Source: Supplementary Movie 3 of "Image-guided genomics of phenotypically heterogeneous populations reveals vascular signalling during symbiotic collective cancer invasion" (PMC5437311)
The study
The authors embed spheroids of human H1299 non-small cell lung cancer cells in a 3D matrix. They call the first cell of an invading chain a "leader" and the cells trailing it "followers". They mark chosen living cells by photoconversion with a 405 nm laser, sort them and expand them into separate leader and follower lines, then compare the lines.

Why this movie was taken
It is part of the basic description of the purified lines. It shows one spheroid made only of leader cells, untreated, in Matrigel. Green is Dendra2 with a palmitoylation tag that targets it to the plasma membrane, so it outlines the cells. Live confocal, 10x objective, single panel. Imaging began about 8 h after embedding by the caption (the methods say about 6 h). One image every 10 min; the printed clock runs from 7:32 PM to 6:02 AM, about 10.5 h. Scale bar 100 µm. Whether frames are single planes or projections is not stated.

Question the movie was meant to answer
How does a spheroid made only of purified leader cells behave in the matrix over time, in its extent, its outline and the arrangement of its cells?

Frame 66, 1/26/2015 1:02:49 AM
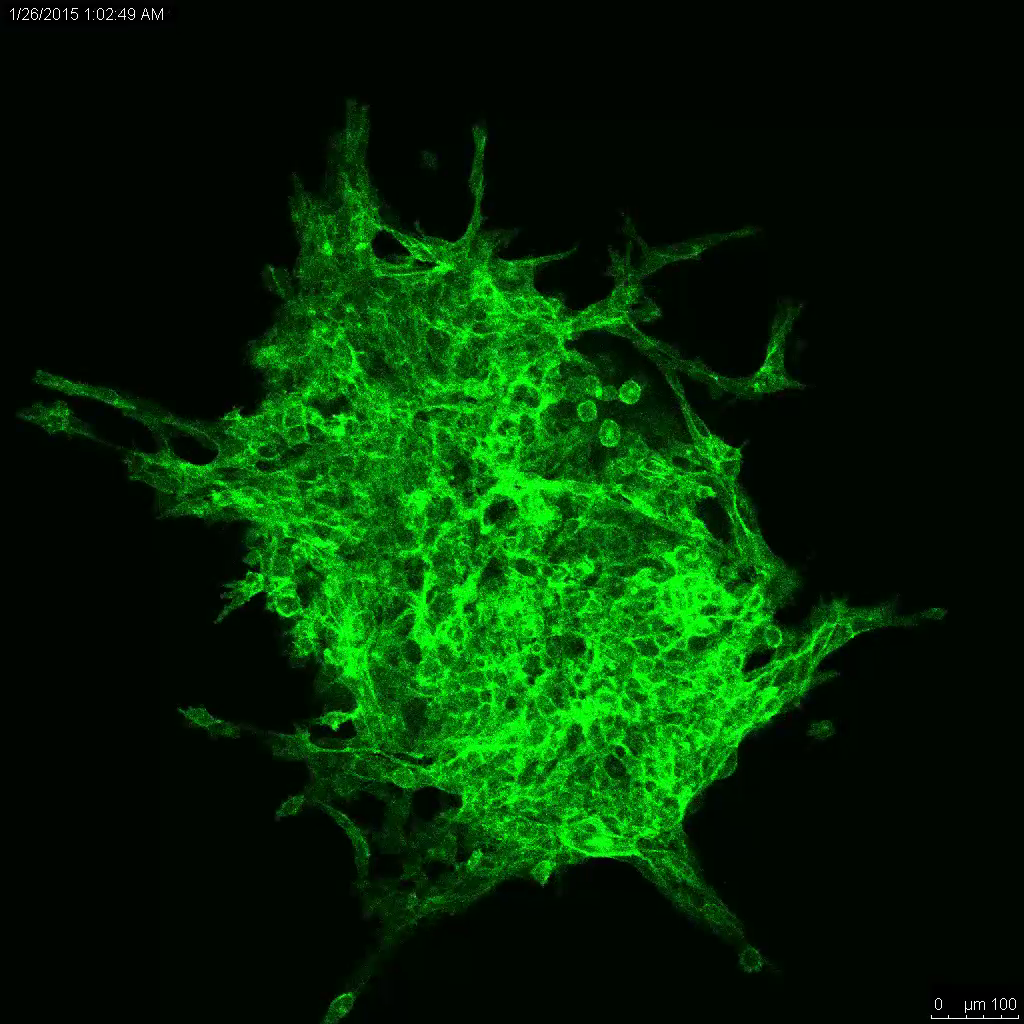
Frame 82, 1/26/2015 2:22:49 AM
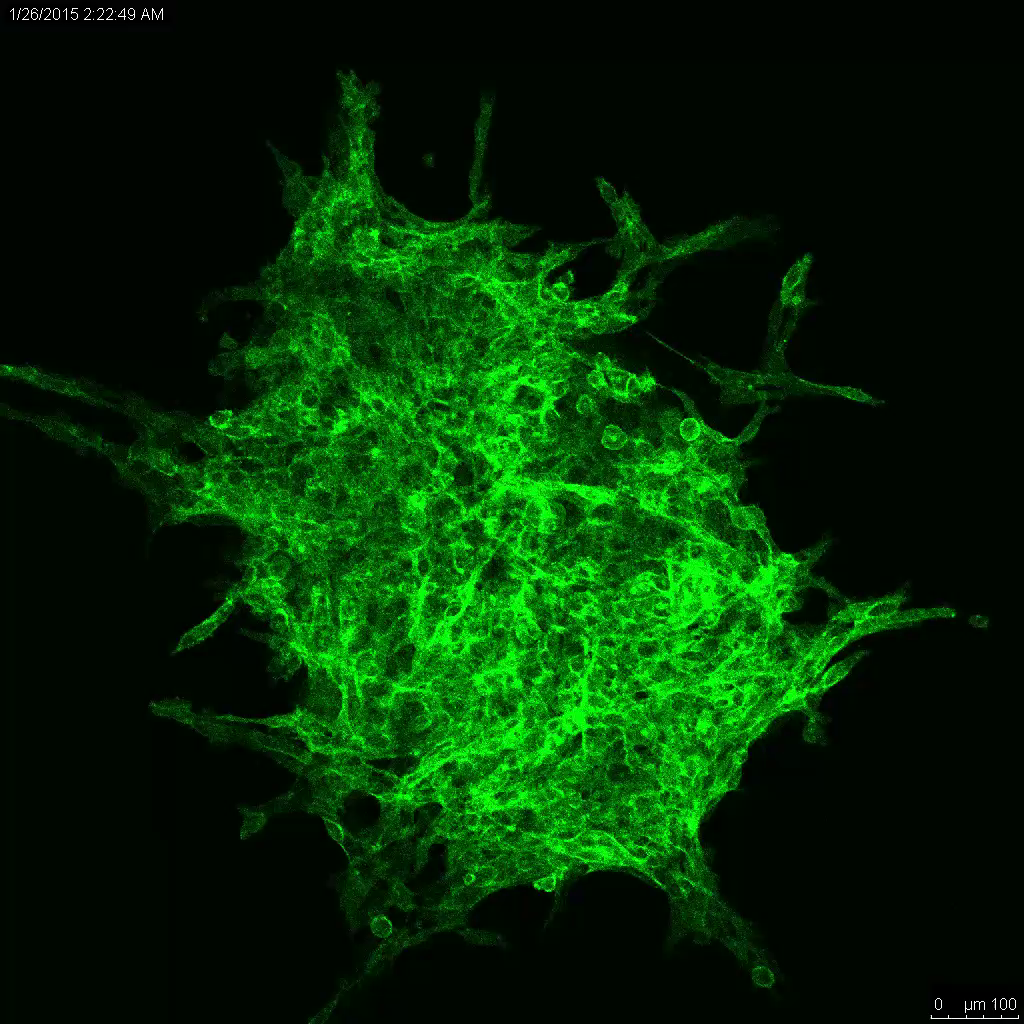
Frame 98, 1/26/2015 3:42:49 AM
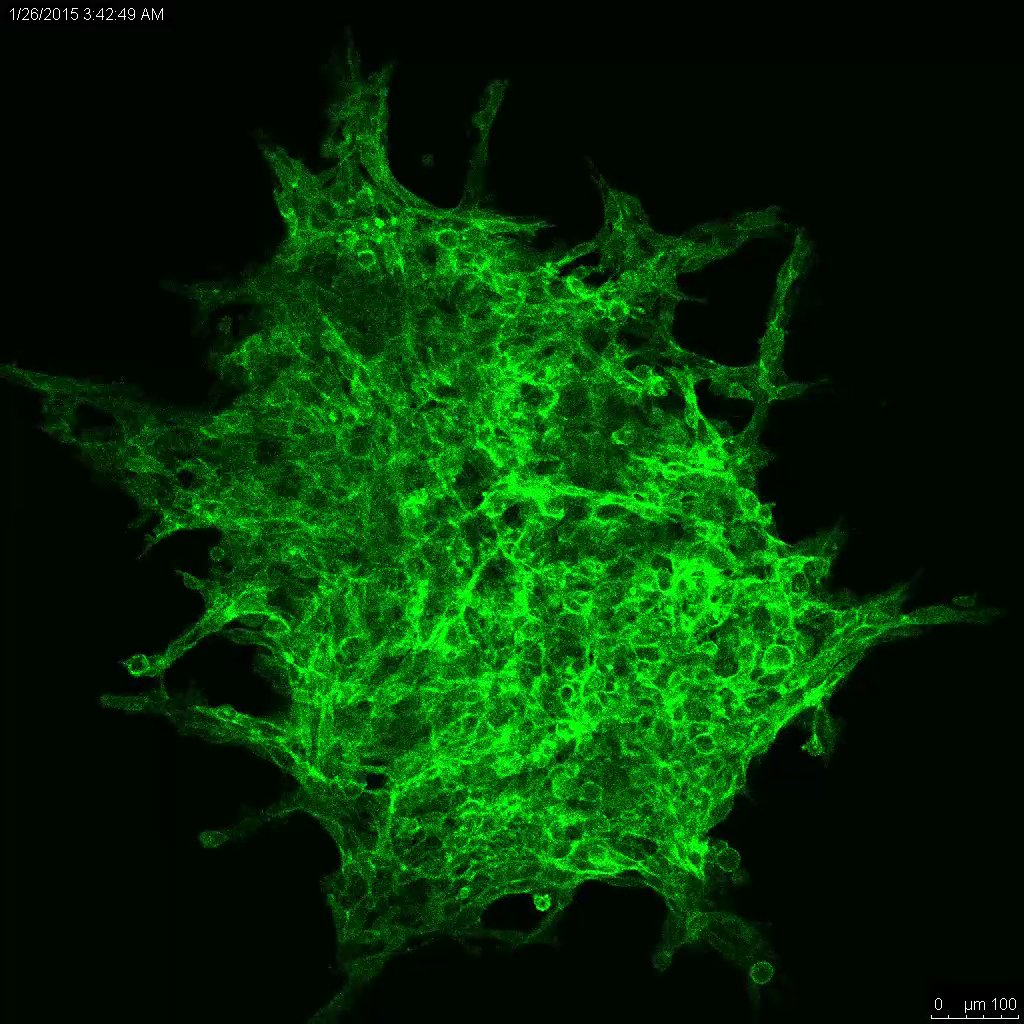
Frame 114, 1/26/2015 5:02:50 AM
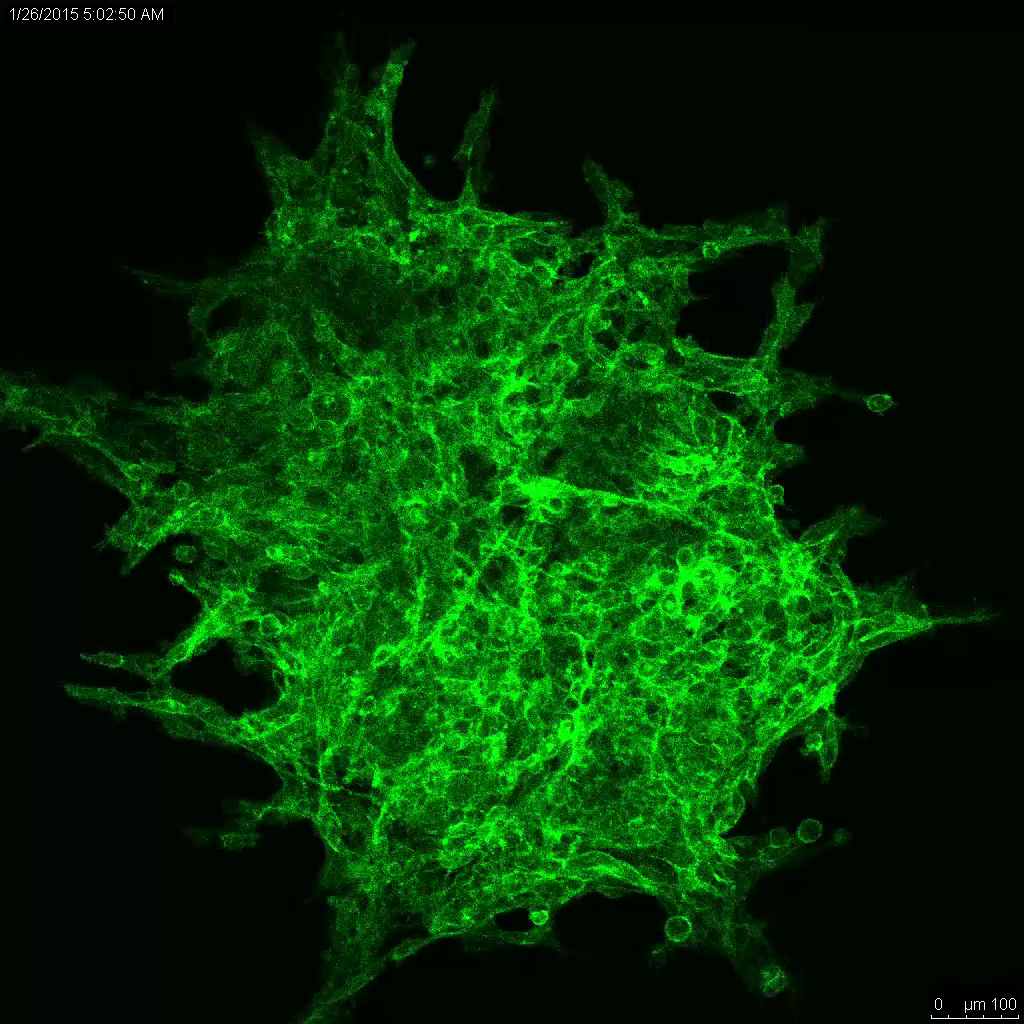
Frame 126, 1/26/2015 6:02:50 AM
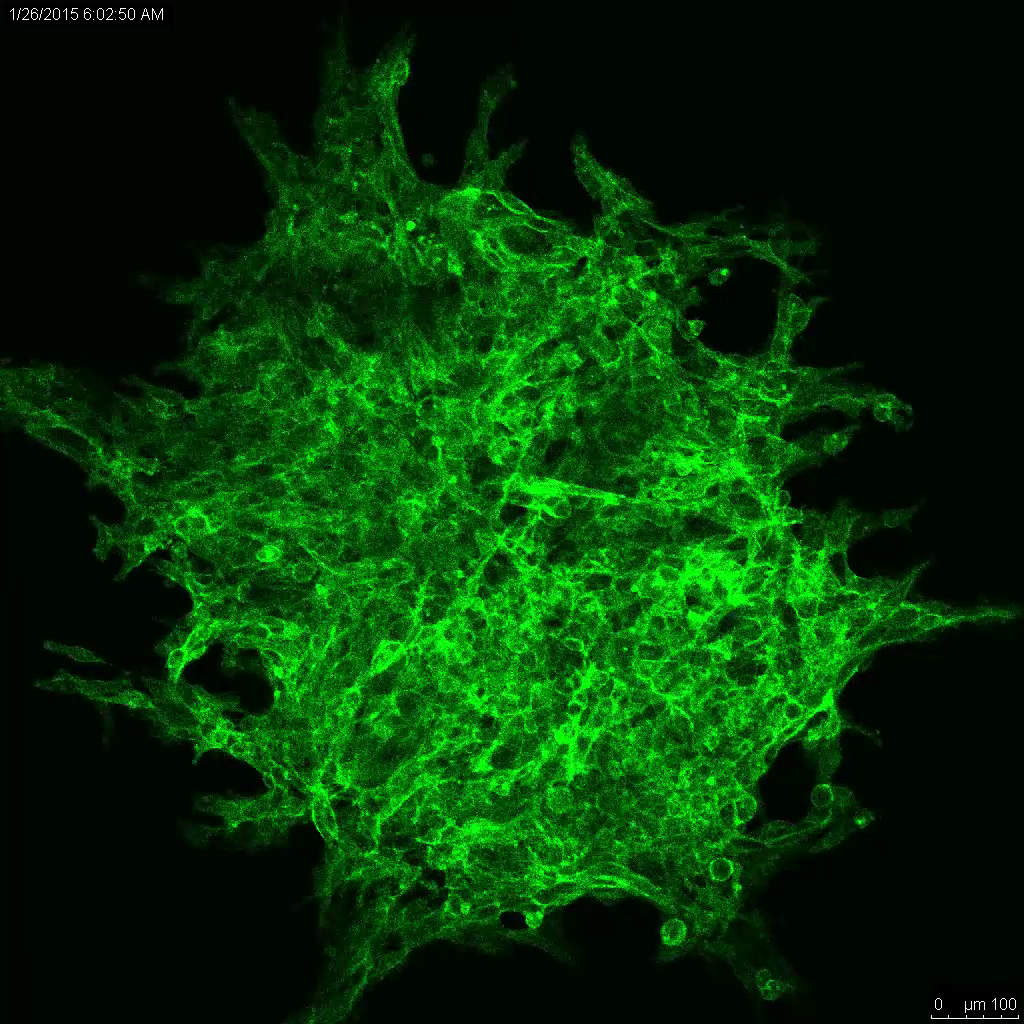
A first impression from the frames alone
A strand-tip cell stays spherical about twice as long as its dividing neighbours, then splits into about three lobes that never respread. In the frames, the tip cell becomes a smooth sphere at about 2:00-2:10 AM, is still spherical at 3:42 AM, and by 3:52 AM shows about three lobes separated by bright membrane. The cluster stays in place to the end, whereas daughters elsewhere flattened in about 20-30 min after roughly 50 min of rounding. Slow proliferation of leaders from mitotic deficiencies has been reported for this system (PMC5991406). Inference: this may be that defect at single-cell level, as a delayed or multipolar division. Blebbing death is also compatible, because there is no chromatin label.

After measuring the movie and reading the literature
A slow, messy division at a strand tip
One cell at the tip of an invading strand stayed round for about 90 minutes and then broke into two or three restless lobes that never flattened, which resembles the slow, unstable divisions the same authors already counted in these leader cells grown flat on a dish.

The count comes first: the whole sequence was seen in 1 of 4 rounded cells that could be followed in this spheroid. No chromatin, caspase or z data exist to show what the lobes are, and an automatic lobe count failed on its positive controls, so lobe numbers are by eye.

What is seen: the cell at the tip of the lower-right strand is a smooth sphere at all ten timepoints from 2:12 to 3:42 AM (circularity 0.88-0.95), then at 3:52 becomes a bent, lobed body (0.51). There is no focus or brightness jump at that step. It keeps rearranging and has not flattened by 6:02.

Several measurements go against the first reading. The cell was already a compact, blebby ball from about 0:12-0:42, and its brightness rises only at 2:42-2:52, so rounding could be 60-70 min rather than 90-110. Neighbours took 30-40 min, about 60 min and, in a cell cut off by the movie's end, at least 70-80 min; 'twice as long' therefore fails as a general statement. The three lobes are not fixed: about two with one septum appear at 5:32-5:42, then about three again. The daughters of the strand neighbour needed 40-60 min to flatten, not 20-30. The cluster's signal rises, but so does that of the strand behind it, so this says little against death.

The best explanation for this one cell is a slow mitosis with unstable cytokinesis (about 0.6). Death, a lasting three-way division and an overlapping strand cell remain possible. Mechanism is untested.

The source paper already describes the behaviour in 2D: about 70% of leader divisions are defective against 6% in followers, most often 'cytokinetic instability', with more than two apparent daughters, blebbing and shape change. Fig. 7a lists long prophase/metaphase, 3+ daughters and mitosis-related death; 7b shows a lobed leader; 7d plots leader times with a median near 47 and a maximum near 110 min. Figs 1, 2 and 6 do not analyse division in spheroids. Two of two follower divisions in Movie 5 gave two plain daughters, though in 2D. PMC5991406 only repeats the source. Failed divisions in other spheroids (PMC5438690) and light-induced delay (PMC10620154) are known.

What is left as new is one probable 3D example at an invading tip. The published defect rate would predict such a cell, and a single unlabelled case cannot establish more.

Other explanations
(1) Blebbing or mitosis-related death, about 0.15. For: compact beforehand, no respreading for 130 min, lobes persist. Against: area grows, lobes keep moving and no fluorescence is lost; the signal rise is weak evidence because the adjoining strand brightened too.
(2) Lasting three-way division, about 0.12. For: about three lobes by eye in most frames. Against: about two lobes and one septum at 5:32-5:42.
(3) Two-way division plus an overlapping strand cell, about 0.13. For: area and signal rise after the split, the strand end touches the cell, z handling is unstated. Against: the cluster stays distinct by eye.
(4) Light-induced delay as a contributing cause, not exclusive: 488 nm can prolong mitosis (PMC10620154). The strand neighbour took 30-40 min in the same field, but dose is unknown and this is one cell.

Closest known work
Nearest: PMC5437311 (source, opened): same leader line, prolonged rounding and >2-lobe instability; differs in being 2D. Left as new: one probable 3D example at a strand tip.
PMC5991406 (opened): restates slow leader proliferation from mitotic deficiencies, citing the source; not independent.
PMC5438690 (opened): division failure in HeLa, Hek293 and TSA/pc spheroids; ends in binucleated cells, no strands or leaders.
PMC10620154 (opened): 488 nm light prolongs mitosis in RPE1; confounder.
PMC7093428 (opened): same group; the search returned no passage on mitosis.
PMC3848935, PMC4872764, PMC7614879 (abstracts only): confinement, matrix and Ras affect division; not this phenotype.

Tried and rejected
Automatic sphere linking over the whole movie: 26,749 hits and tracks up to 520 min in the packed core, i.e. cell outlines, so no population of rounding times. Automatic lobe counting by watershed: failed on visible two-cell splits, discarded. Follower spheroid as control: single cells not resolved. A touching pair at right (3:32-5:12) excluded as inseparable. Repeated frames or focus jump as the cause of the break: rejected. Signal rise as evidence against death: downgraded, because the neighbouring strand brightened as well.

